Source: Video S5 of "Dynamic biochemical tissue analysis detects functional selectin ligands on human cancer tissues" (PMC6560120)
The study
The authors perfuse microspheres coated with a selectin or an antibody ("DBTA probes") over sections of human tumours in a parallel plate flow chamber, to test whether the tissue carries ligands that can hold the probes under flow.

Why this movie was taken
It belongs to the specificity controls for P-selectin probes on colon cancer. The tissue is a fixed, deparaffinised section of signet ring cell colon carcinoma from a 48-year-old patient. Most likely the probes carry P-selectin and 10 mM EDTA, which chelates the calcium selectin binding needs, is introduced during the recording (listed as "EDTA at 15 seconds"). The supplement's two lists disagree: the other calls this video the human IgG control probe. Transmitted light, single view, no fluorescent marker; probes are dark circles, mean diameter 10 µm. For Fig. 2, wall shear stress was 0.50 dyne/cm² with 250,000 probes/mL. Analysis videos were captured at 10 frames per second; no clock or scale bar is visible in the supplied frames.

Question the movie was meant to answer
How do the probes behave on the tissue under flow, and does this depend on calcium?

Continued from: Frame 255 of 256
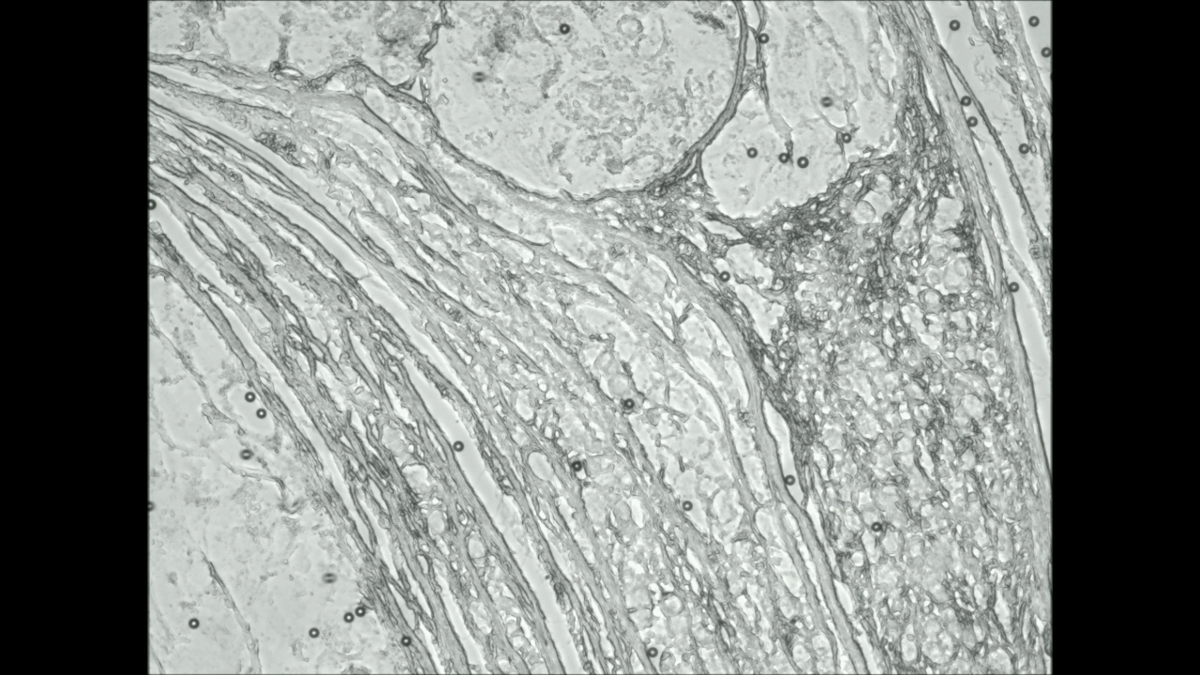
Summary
P-selectin on the beads most likely holds them to the tissue through calcium-dependent bonds with preserved glycans, while flow pulls them along. For about 16 s (at the stated 10 frames per second), some 65 to 85 beads were held at any time and bonds broke and re-formed quickly. In the mucin pools, beads braked, crept a few diameters between views and passed fixed neighbours. The stroma and cell-rich region also caught beads, but with more skips and losses.

At about 16 s, several beads in the large pool slipped. By 17 s about 13 of its 23 had left, and the rounded pool lost about half of its beads over the next 0.7 s. By 21 s rolling was nearly gone, although a pair on the rounded pool's rim had held for over a second into this last stretch. From 21 s to 25.5 s, beads kept passing but none was clearly caught. The 29 beads that stayed were immobile, probably snagged or stuck without selectin.

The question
The probes roll, pause, detach and are recaptured under flow, most smoothly over mucin (frames 1 to 144). This behaviour ends soon after the listed EDTA time: slips at frame 162, clustered release at 169 and 176, and almost no rollers by 208. Frames 240 and 255 show beads still arriving without capture. Passing beads travel about six diameters per frame before the release, about five during it and six again afterwards, so neither a flow surge nor stopped flow explains the loss. The same field without EDTA (Video S4) keeps roughly 100 to 120 beads held to its end. Calcium dependence is therefore strongly supported, though EDTA entry is not visible and calcium is not restored.

The companion movies also settle the label. Video S6 shows this same field with only five beads held throughout, none rolling, as expected for the IgG control. Video S5 is therefore the P-selectin movie with EDTA.

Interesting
First, 28 of the 29 beads that survive to frame 255 already sat in the same places in frame 1, whereas almost every bead caught during the movie was later lost. At least 13 of these places are also occupied in Video S4, five of them in the IgG movie too, so some beads probably stayed stuck between recordings. Their sticking need not involve P-selectin, although P-selectin can also bind dense sulfatide when EDTA is present (PMC6722823). I am confident of the pattern, not the cause, and the order of recording is not given. IgG-coated beads on fresh tissue, longer contact times and sulfatase would help separate these.

Second, the large pool emptied before the rounded pool, although it lies further along the flow. The pools occupy different flow lanes, so a slanted EDTA front is possible, but stromal beads upstream of the large pool held for longer than its rollers. Its ligand may be sparser or bind more weakly. Confidence is moderate. A dye front with the EDTA, plus glycan staining of the same section, would test this.

Third, the cell-poor pools sustain rolling, so secreted mucin may carry much of the ligand, perhaps as a decoy for P-selectin in the living tumour. This is likely for binding, speculative for function. Sialidase, mucin-selective protease and MUC2 staining could identify the carrier.

